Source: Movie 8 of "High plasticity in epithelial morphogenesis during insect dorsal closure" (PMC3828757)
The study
In dorsal closure the left and right epidermal flanks of an insect embryo come to replace the extraembryonic tissue covering the yolk on the back. Tribolium normally has two such tissues, amnion and serosa. The authors compare wild type with embryos given parental RNAi against Tc-zen1, a treatment known to remove serosal identity and leave the amnion as the only extraembryonic tissue.

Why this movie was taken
It is the tracked version of Movie 6, a dorsal view of a live Tc-zen1 RNAi embryo, for comparison with a tracked wild-type embryo. All nuclei carry GFP (ubiquitous nuclear-GFP line; grey). Overlaid circles and tracks mark selected nuclei: orange for amnion, green for dorsal epidermis. The vitelline membrane is autofluorescent. Single panel, anterior left. Each frame is a maximum-intensity projection (50 µm stack, 5 µm steps) at 25°C, every 5 min for the first 530 min, then every 10 min; the clock runs from 0 to 1170 min. Scale bar 100 µm.

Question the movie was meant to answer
Without a serosa, how do amniotic and epidermal nuclei move over time, in what directions, and do the two tissues or the two sides differ?

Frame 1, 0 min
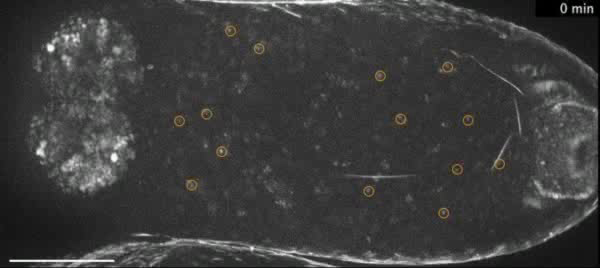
The back of this Tribolium embryo is still yolk, roofed by a thin extraembryonic epithelium that the epidermal flanks must eventually replace. In wild type, amnion and serosa rupture and fold back over the yolk. The serosa then contracts into a compact dorsal organ, drawing the attached amnion and flanks along before the extraembryonic tissue sinks into the yolk and the epidermis seals at the midline. Tc-zen1 RNAi removes serosal identity, so the amnion alone must cover the yolk and give way to the flanks. The tracks ask whether it can organise that withdrawal, and whether epidermis on both sides advances with it.

At the start, the embryo is wide open dorsally. The amnion's nuclei are faint and widely scattered between head and abdomen, as expected of a stretched squamous sheet, and about fourteen are marked. The two head lobes, by contrast, are packed with nuclei; a few very bright, compact spots may be dying cells, though one frame cannot establish that. Abdominal tissue occupies the posterior end. No epidermal nuclei are marked yet, so the flanks probably still lie too far lateral or ventral to follow. The sharp lines across the yolk are probably creases in the autofluorescent vitelline membrane, not tissue boundaries.

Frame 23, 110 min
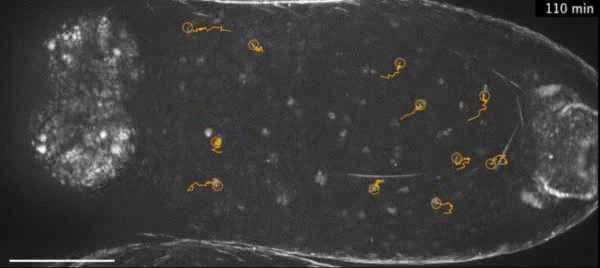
The amnion is shifting locally over the yolk but has not begun an organised withdrawal. Most tracked nuclei move only about 5 to 30 µm in 110 min. Several posterior nuclei first drift toward the abdomen; those on one side then largely hold their new positions, while most on the other double back. Near the head, one lateral nucleus travels about 40 µm anteriorly while another, on the opposite side, moves posteriorly. These divergent paths show no midline convergence or common contraction. Yolk movements or small tension changes probably push the pliable sheet about.

The head lobes and abdomen barely move, and there are still no epidermal tracks, so the dorsal opening persists. Three amniotic tracks have ended, but this need not mean cell loss: faint nuclei are easily lost from view. Bright spots in one head lobe recur in nearly the same places throughout, far longer than a typical mitosis. They could be dying cells or a stable group of bright cells. The authors' tracked wild-type embryo also has a bright cluster in its head, so they need not reflect loss of the serosa.

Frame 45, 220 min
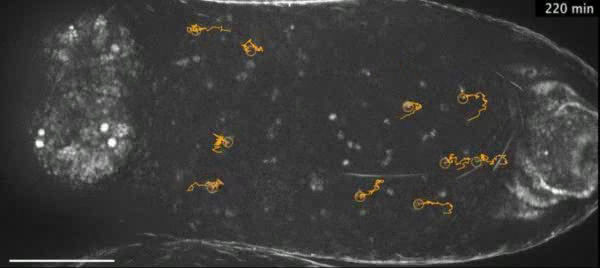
The posterior amnion now moves as a more coherent sheet. All six of its nuclei still tracked travel about 10 to 20 µm toward the head, on both sides and near the midline, including those that were holding their positions. Anterior amniotic nuclei only jitter or shift up to about 10 µm in mixed directions, so the sheet is not moving as one. The head lobes and membrane creases stay nearly still, which argues against drift of the whole egg.

Tissue flanking the abdomen broadens and extends forward over the yolk at the same time, probably the epidermal edge coming into view. Because amnion and flank are continuous, the flank may push forward or the amnion may pull it; the timing cannot separate these. At roughly 0.1 to 0.2 µm/min, this is a slow start, without midline convergence or rupture.

One tracked amniotic nucleus brightens from about 165 min, then dims; its track continues, so death is not shown. Another track ends by 165 min. The compact bright spots in one head lobe persist in place, again too long for mitosis.

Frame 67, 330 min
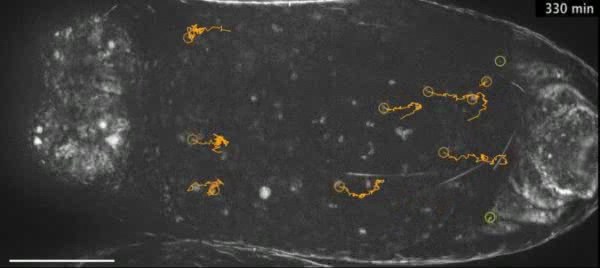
The posterior amnion is now withdrawing steadily toward the head, and the movement is speeding up. Its nuclei advance together on both sides and near the midline, at about 0.2 to 0.3 µm/min. Those nearest the abdomen gain about 33 µm while those further forward gain 22 to 25 µm, so the sheet probably shortens along the body axis as it moves. That would fit contraction further forward, pushing from the flanks, or both. A newly marked nucleus beside the abdomen makes a small shift backward instead.

The anterior amnion still lacks a common direction: one nucleus near the midline moves headward, mostly after 310 min, while lateral ones barely move. The head lobes are nearly still.

Epidermal nuclei are now marked on both sides of the abdomen, confirming that the flank has come into view, but their tracks are too short to compare sides. Three older amniotic tracks end. A large nucleus brightens untracked over the yolk, possibly a yolk nucleus or dying cell.

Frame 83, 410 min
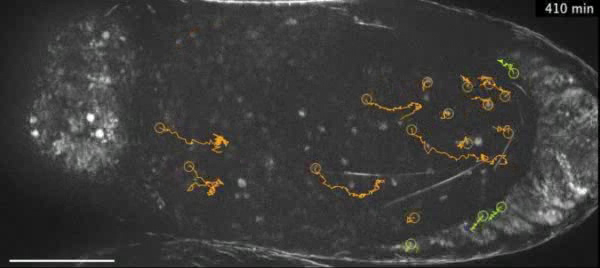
The epidermal flanks are now advancing symmetrically while the amnion between them parts along the body axis. Tracked epidermal nuclei on both sides move about 15 to 18 µm toward the midline and tailward, fastest after about 370 min, and the abdomen's front edge recedes tailward.

The front and middle amnion move headward, up to about 35 µm, at 0.2 to 0.45 µm/min, and the anterior nuclei now join in. Several nuclei also drift toward the same side, so midline convergence is not symmetrical. Most newly followed nuclei near the abdomen go tailward by about 5 to 20 µm instead. This corrects the earlier picture of the posterior amnion withdrawing headward as a unit; the backward shift beside the abdomen was an early sign of this split.

The head shifts slightly headward while the membrane creases stay put, so egg drift is unlikely. The embryo is probably beginning to flex ventrally, drawing its two ends off the back and stretching the attached amnion; in the authors' lateral film of another Tc-zen1 RNAi embryo the head swings forward and ventrally in this way. Local contraction near the head could add to it. No rupture is visible.

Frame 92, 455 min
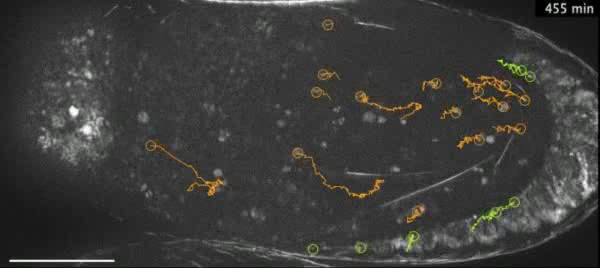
The amnion is still being drawn apart along the body axis, now faster at its head end. The tracked nucleus nearest the head travels about 40 µm forward, close to 1 µm/min, and mid-body nuclei go forward at up to 0.5 µm/min. Posterior nuclei move 8 to 19 µm tailward, mostly further the closer they lie to the abdomen, so the sheet is probably stretching between the two groups.

The head tissue shifts about 15 µm forward, probably around the anterior pole, while the abdomen's edge retreats about 10 to 15 µm. The anterior amnion therefore outpaces the head, so head movement alone cannot carry it. The authors describe an amniotic bulge that migrates and is resorbed in this embryo, and in their brightfield film of another Tc-zen1 RNAi embryo the rear edge of a dorsal bulge travels toward the head. The fast anterior nucleus is probably part of that migration, driven by amniotic contraction near the head or by pushing from the flanks.

Beside the abdomen, epidermal nuclei on both sides move 12 to 16 µm, mainly tailward. Further forward, epidermis is marked on one side only, and amniotic nuclei drift away from that side. Either that flank leads or the embryo rolls slightly, so the symmetry noted earlier holds only posteriorly. No rupture is visible.

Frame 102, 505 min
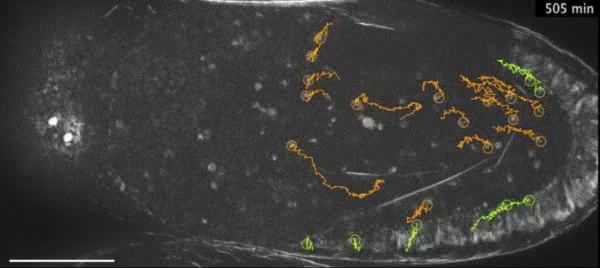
The embryo keeps opening along its axis, and around mid-body the amnion now also narrows toward the midline. Head tissue slips about 20 µm forward, and less of it remains in view, supporting movement around the anterior pole. The abdomen's edge retreats about 18 µm, with nearby amniotic nuclei following tailward by 12 to 22 µm. The mid-body nucleus followed longest slows to about 0.2 µm/min.

Mid-body amniotic nuclei approach the midline from both sides, one by about 15 µm, while the epidermis marked on one side advances 8 to 11 µm. Rolling alone would carry both sides the same way, so the flanks are probably closing in, by their own pushing, amniotic contraction or both.

Beside the abdomen, one flank moves inward while the other goes almost straight tailward, and the amnion between shifts away from the inward-moving flank, so a slight posterior twist remains possible. The most anterior amniotic track has ended, leaving contraction near the head untested. No rupture is visible.

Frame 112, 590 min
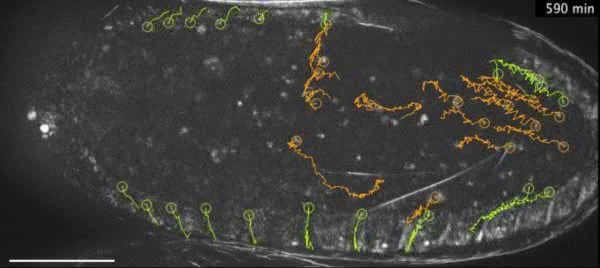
Dorsal closure now runs along most of the embryo, with both epidermal flanks moving over the yolk and the amnion narrowing between them. At mid-body one flank advances about 34 µm, mostly before 570 min. The opposite flank, trackable only from about 515 min, gains just 11 µm. Both sides move inward, so rolling alone cannot explain this. Toward the head, flank nuclei on both sides move inward and headward, up to 25 µm after 540 min, probably following the head around the anterior pole.

Just behind the head, untracked dim nuclei gather into a curved rim around a darker hollow some 50 to 60 µm across. It is clearest around 540 to 560 min and has lost its outline by 590 min. This is probably the amniotic bulge the authors describe, being resorbed after migrating forward, though a projection cannot show it sinking and the rim carries no tissue label.

Beside the lagging flank, outer amniotic nuclei move inward about 22 µm but inner ones only 8 µm, so this amnion is compressing sideways, by flank pushing or its own contraction. The mid-body amnion stops travelling headward and shifts 5 to 14 µm tailward. The posterior amnion travels about 20 µm with the abdomen, now almost as a unit, so most axial stretch probably lies further forward. No rupture is visible.

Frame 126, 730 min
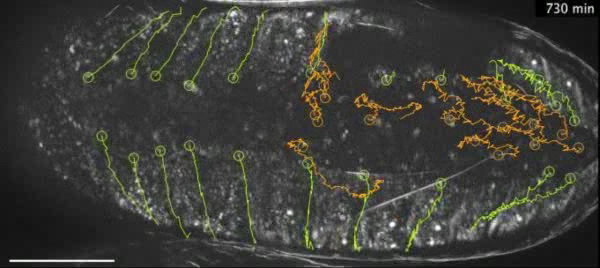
Both epidermal flanks now advance steadily over the yolk, closing the back fastest toward the head. There, nuclei on each side gain about 45 to 60 µm toward the midline, close to 0.4 µm/min, shrinking the gap between tracked fronts from roughly 175 to 56 µm. At mid-body both sides gain about 43 µm, so the earlier lag was temporary. The sides still differ in direction: anterior nuclei on the formerly lagging flank also travel 25 to 57 µm headward, against 10 to 19 µm opposite, perhaps because the head turns unevenly.

The flanks outrun the amnion. Tracked mid-body amniotic nuclei shift only about 5 to 23 µm, all toward the same side, and spacing to the nearest tracked epidermis falls from about 35 to 15 µm on one side and 64 to 16 µm on the other. The amnion is probably contracting, folding or slipping beneath the epidermis; a projection cannot separate these. One amniotic track beside a flank ends as epidermis nears, but internalisation is unproven. Beside the abdomen, flanks move both inward and tailward.

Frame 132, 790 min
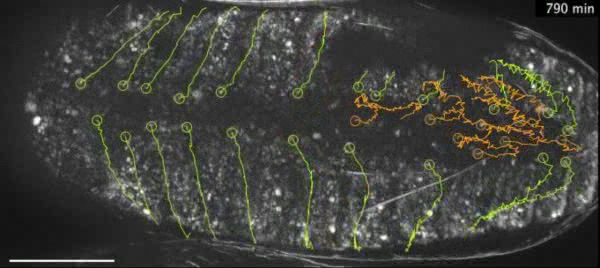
The flanks keep converging over the whole opening, while the remaining posterior amnion reverses and withdraws headward. Its tracked nuclei travel about 17 to 29 µm forward, against about 5 to 7 µm for epidermis beside the abdomen. Membrane creases stay still, so neither egg drift nor passive carriage by the embryo explains this. The most posterior measurable nucleus moves furthest, so the sheet is shortening along the axis, probably by contraction or a pull from further forward. The earlier tailward coupling to the abdomen was therefore temporary.

Around mid-body both flanks gain about 20 to 26 µm toward the midline. Nearer the head, one flank gains 15 to 24 µm and the other only 6 to 13 µm, and the gap between fronts falls from about 57 to 27 µm at its narrowest. Beside the abdomen it is already down to about 42 µm, leaving the opening widest (about 58 µm) over the posterior amnion. The back is therefore narrowing from both ends, not zipping shut from the head.

All amniotic tracks at the front of the opening end by 770 min. One ends where epidermis reaches it, another about 35 µm ahead of the tracked epidermis, so sinking, fading or death remain possible alongside covering.

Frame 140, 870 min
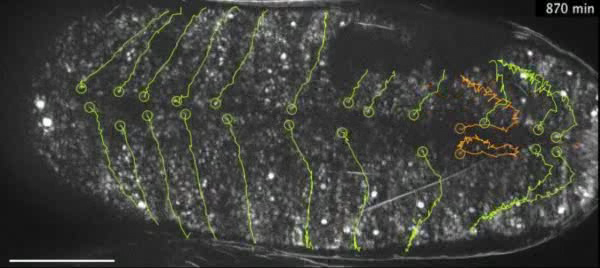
The flanks have nearly met at both ends of the opening. The gap between tracked flanks falls from 27 to 13 µm at its narrowest toward the head and from about 42 to 19 µm beside the abdomen, leaving the widest opening (about 35 µm) over the posterior amnion. At mid-body both flanks gain about 13 to 16 µm, at roughly half their previous speed. Near the head one side gains 10 to 13 µm, the other only 3 to 8 µm.

The amnion keeps shortening along the body axis. Its two longest-lasting posterior nuclei move 17 to 20 µm headward, mostly before 860 min, while one further forward moves only about 7 µm. Abdominal epidermis also shifts headward about 7 to 10 µm, perhaps pulled along.

Only these two amniotic tracks survive. One other ends beside advancing epidermis, but some end near the midline, ahead of it. Sinking into the yolk is therefore plausible, though fading or death remains possible.

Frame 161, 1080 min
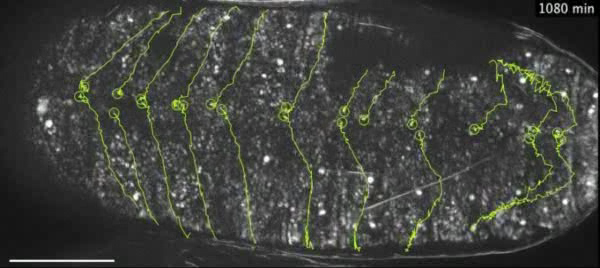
The back is essentially closing: the flanks come together along nearly the whole axis, last over the posterior amnion. Most anterior pairs of tracked epidermal nuclei nearly meet by 940 min and those beside the abdomen by about 1010 min, then barely move. The former widest opening shrinks from about 35 to 13 µm, still slowly narrowing until about 1040 min. Marked nuclei need not lie at the very edge, so small remaining gaps do not prove an open seam, nor does proximity prove fusion.

The sides contribute unequally. One flank gains about 8 to 16 µm across the back at most levels along the axis; toward the head, the other gains under 5 µm, having probably reached the midline already, though slight rolling could exaggerate this.

The last two amniotic tracks end just after 880 and 940 min, about 20 to 35 µm from the nearest tracked epidermis. The final nucleus had stopped withdrawing. Sinking beneath the joining flanks is likely, but fading or death remains possible. No compact dorsal organ is visible at this stage, so the flanks meet without an obvious one beneath the seam.

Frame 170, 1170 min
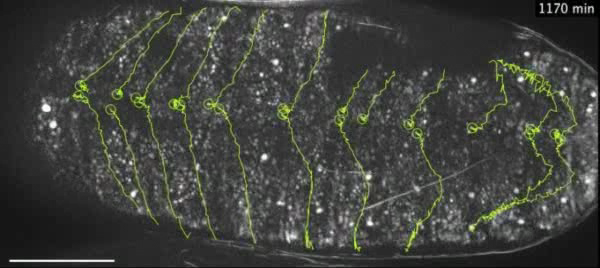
Closure has reached a plateau. The flanks face each other along the back and hold their positions instead of recoiling, so the midline join is probably stable, although nuclei alone cannot show a sealed seam. Most tracked epidermal nuclei move only about 1 to 3 µm in 90 min. Much of this is a slight headward shift shared with untracked nuclei while the membrane creases stay still, so the embryo is settling, not actively closing. Small exceptions remain: one anterior pair narrows from about 19 to 16 µm, and the last wide pair over the former posterior amnion from about 14 to 12 µm.

No amniotic nuclei are tracked, and no dorsal organ is visible. The amnion has probably been internalised, but its fate cannot be followed here. Together with the earlier tracks, this shows that epidermal flanks can converge from both sides without a serosa, while the amnion moves largely along the body axis. Whether amniotic contraction helped pull them in remains unresolved.

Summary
In this serosa-less embryo, the amnion covers the yolk until the epidermal flanks replace it. Until about 110 min the amnion mostly shifts locally, without a common direction; from then until 330 min its posterior part moves headward, slowly at first. From about 370 min the head and abdomen draw apart, probably as the embryo flexes ventrally and its ends slide off the back. The amnion between them is drawn out along the axis, front nuclei going headward at up to 1 µm/min and posterior ones tailward, until about 505 min. Around 540 min dim nuclei form a rim around a hollow just behind the head, gone by 590 min: probably the amniotic bulge that the authors describe as migrating and being resorbed.

The flanks then move inward along most of the body, fastest toward the head (about 0.4 µm/min by 730 min). By 790 min the posterior amnion has reversed and is withdrawing headward. The opening narrows from both ends, and the last amniotic track ends by 950 min. Most tracked flank nuclei nearly meet by 1010 to 1040 min and then hold position. No rupture or lasting compact dorsal organ is visible. The amnion probably sinks beneath the joining flanks, but neither its internalisation nor a sealed seam can be shown.

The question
The movie answers this partly. Amniotic nuclei move mainly along the body axis, in different directions by region and time (330, 505 and 790 min). Some at mid-body also approach the midline. Epidermal nuclei move mainly toward the midline, with headward movement in front and early tailward movement beside the abdomen (790 and 1170 min). The tissues therefore differ clearly.

The two sides are broadly mirror-image. One flank appears ahead at mid-body by 505 min, and the other moves further headward in front; slight rolling could exaggerate both. In the authors' tracked wild-type embryo, by contrast, a contracting serosa occupies the centre and most tracked amnion lies beside the flanks. Only selected nuclei are followed, amniotic tracks often end early, and no forces are measured.

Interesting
First, the posterior amnion follows the abdomen tailward, then withdraws headward by 790 min. Stretch from the flexing embryo may give way to active contraction. The reversal is certain, its cause is not. Imaging myosin and cutting the amnion with a laser on either side of the reversal would test this.

Second, the back closes from both ends, last over the posterior amnion. The abdominal flanks start closer together (about 105 µm apart at 590 min, against 170 to 190 µm further forward), whereas the head end closes faster. I am fairly confident of the order. The tracked wild-type flanks also stay furthest apart between the two ends, so the order may not depend on losing the serosa. Ablating the last amnion should speed closure if it resists and slow it if it pulls.

Third, the rim behind the head may be where the amnion is disposed of. In the authors' brightfield film of another Tc-zen1 RNAi embryo, the rear edge of a dorsal bulge travels headward and vanishes behind the head, which fits. My confidence is moderate, because the rim nuclei are not tracked. An amnion-specific reporter imaged in depth would show whether they are amniotic and sink there.

